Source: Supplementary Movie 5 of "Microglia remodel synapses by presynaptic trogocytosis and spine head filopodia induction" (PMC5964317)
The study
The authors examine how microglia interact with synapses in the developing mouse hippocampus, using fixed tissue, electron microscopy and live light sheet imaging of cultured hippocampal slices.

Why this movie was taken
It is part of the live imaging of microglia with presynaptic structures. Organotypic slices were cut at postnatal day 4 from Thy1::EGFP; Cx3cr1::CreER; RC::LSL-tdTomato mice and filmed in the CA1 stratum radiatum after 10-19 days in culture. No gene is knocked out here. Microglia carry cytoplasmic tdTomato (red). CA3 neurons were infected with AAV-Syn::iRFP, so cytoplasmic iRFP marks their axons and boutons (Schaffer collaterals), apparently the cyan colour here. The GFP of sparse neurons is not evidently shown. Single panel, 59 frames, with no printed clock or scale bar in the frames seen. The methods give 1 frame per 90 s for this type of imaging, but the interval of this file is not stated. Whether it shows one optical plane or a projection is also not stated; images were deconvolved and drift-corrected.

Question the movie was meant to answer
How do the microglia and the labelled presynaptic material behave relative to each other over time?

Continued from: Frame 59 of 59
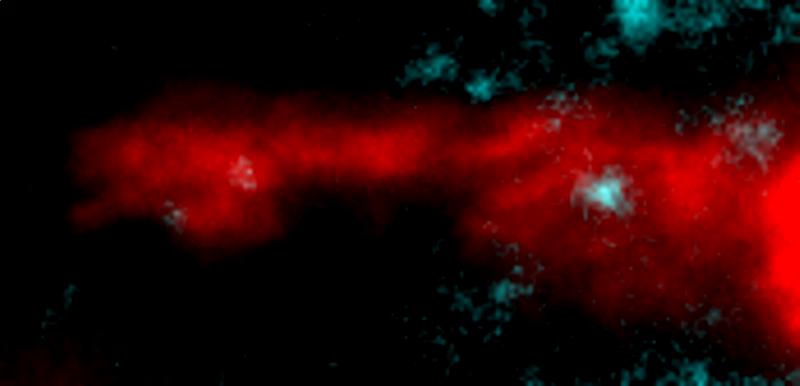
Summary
Microglia probe neuropil by extending and folding back thin, probably actin-driven sheets; this one did so throughout while its main shaft persisted. Times assume 90 s per frame, which is not confirmed for this file. From frames 1 to 26 (0 to about 38 min), the process repeatedly covered and released two iRFP-labelled presynaptic bodies, which stayed nearly in place although their signals rose and fell widely, mostly through focus. At frame 28 (about 40 min), a bright body appeared inside the head, about one width inward from where the larger body had been, and largely excluded tdTomato. From frames 29 to 46 (42 to 68 min), the cargo stayed in the distal process, deforming beside the small anchored fragment. From frame 33 (48 min), an iRFP body reappeared at the captured body's original site. By frame 50 (about 74 min), the cargo had separated from the fragment and begun stepwise runs toward the presumed soma, probably on microtubules. By frame 59 (87 min), it had paused in the broad process base, dimmer but still iRFP-positive, while the head kept remodelling and the small fragment remained in place.

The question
The movie answers partly. The microglia usually touches presynaptic material and lets it go, but it probably internalises one piece and carries it toward its soma. Frames 28 to 40 show cargo in a tdTomato-poor pocket; frames 50 to 56 show an iRFP body travelling while external iRFP structures barely move, which is the strongest evidence. Partial uptake, or trogocytosis, fits best with the body that regrows at the capture site. The small fragment is weaker evidence, because it was a distinct body from the start. In other work, microglia have been watched taking pieces of axons in Xenopus tadpoles (PMC7963485). Two links are inferred here: the capture itself, because total iRFP rises about ninefold in that frame, and the identity of the cargo across its long jump at frame 50. Membrane sealing, severance from the axon and digestion are not shown. Nor can the movie tell whether the piece came from an active synapse, since no postsynaptic or release marker is visible.

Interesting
The captured body's site is empty at frames 29 to 32, then holds a body that is as bright by frame 49 as the original was at frame 1. A bouton remnant may have refilled, which would support trogocytosis; or the bouton was never eaten, left the focal depth and returned, as it did at frame 16, and the cargo had another origin. Low confidence. Photoconverting single boutons, with full volumes and an axonal membrane marker, would distinguish these.

The cargo lingers for about 20 frames before its runs. A short recoil at frame 43 hints that an axonal thread must break first, but total iRFP triples in that frame, so a depth change contributes. Low confidence. Label axonal and microglial membranes, then test whether cutting the thread starts transport early.

The cargo travels somaward while the head spreads outward, and keeps its iRFP. Transport may be independent of edge remodelling and precede degradation. Moderate confidence for transport, low for delayed degradation. Test with acute dynein or actin inhibition, and with pH and lysosome reporters.

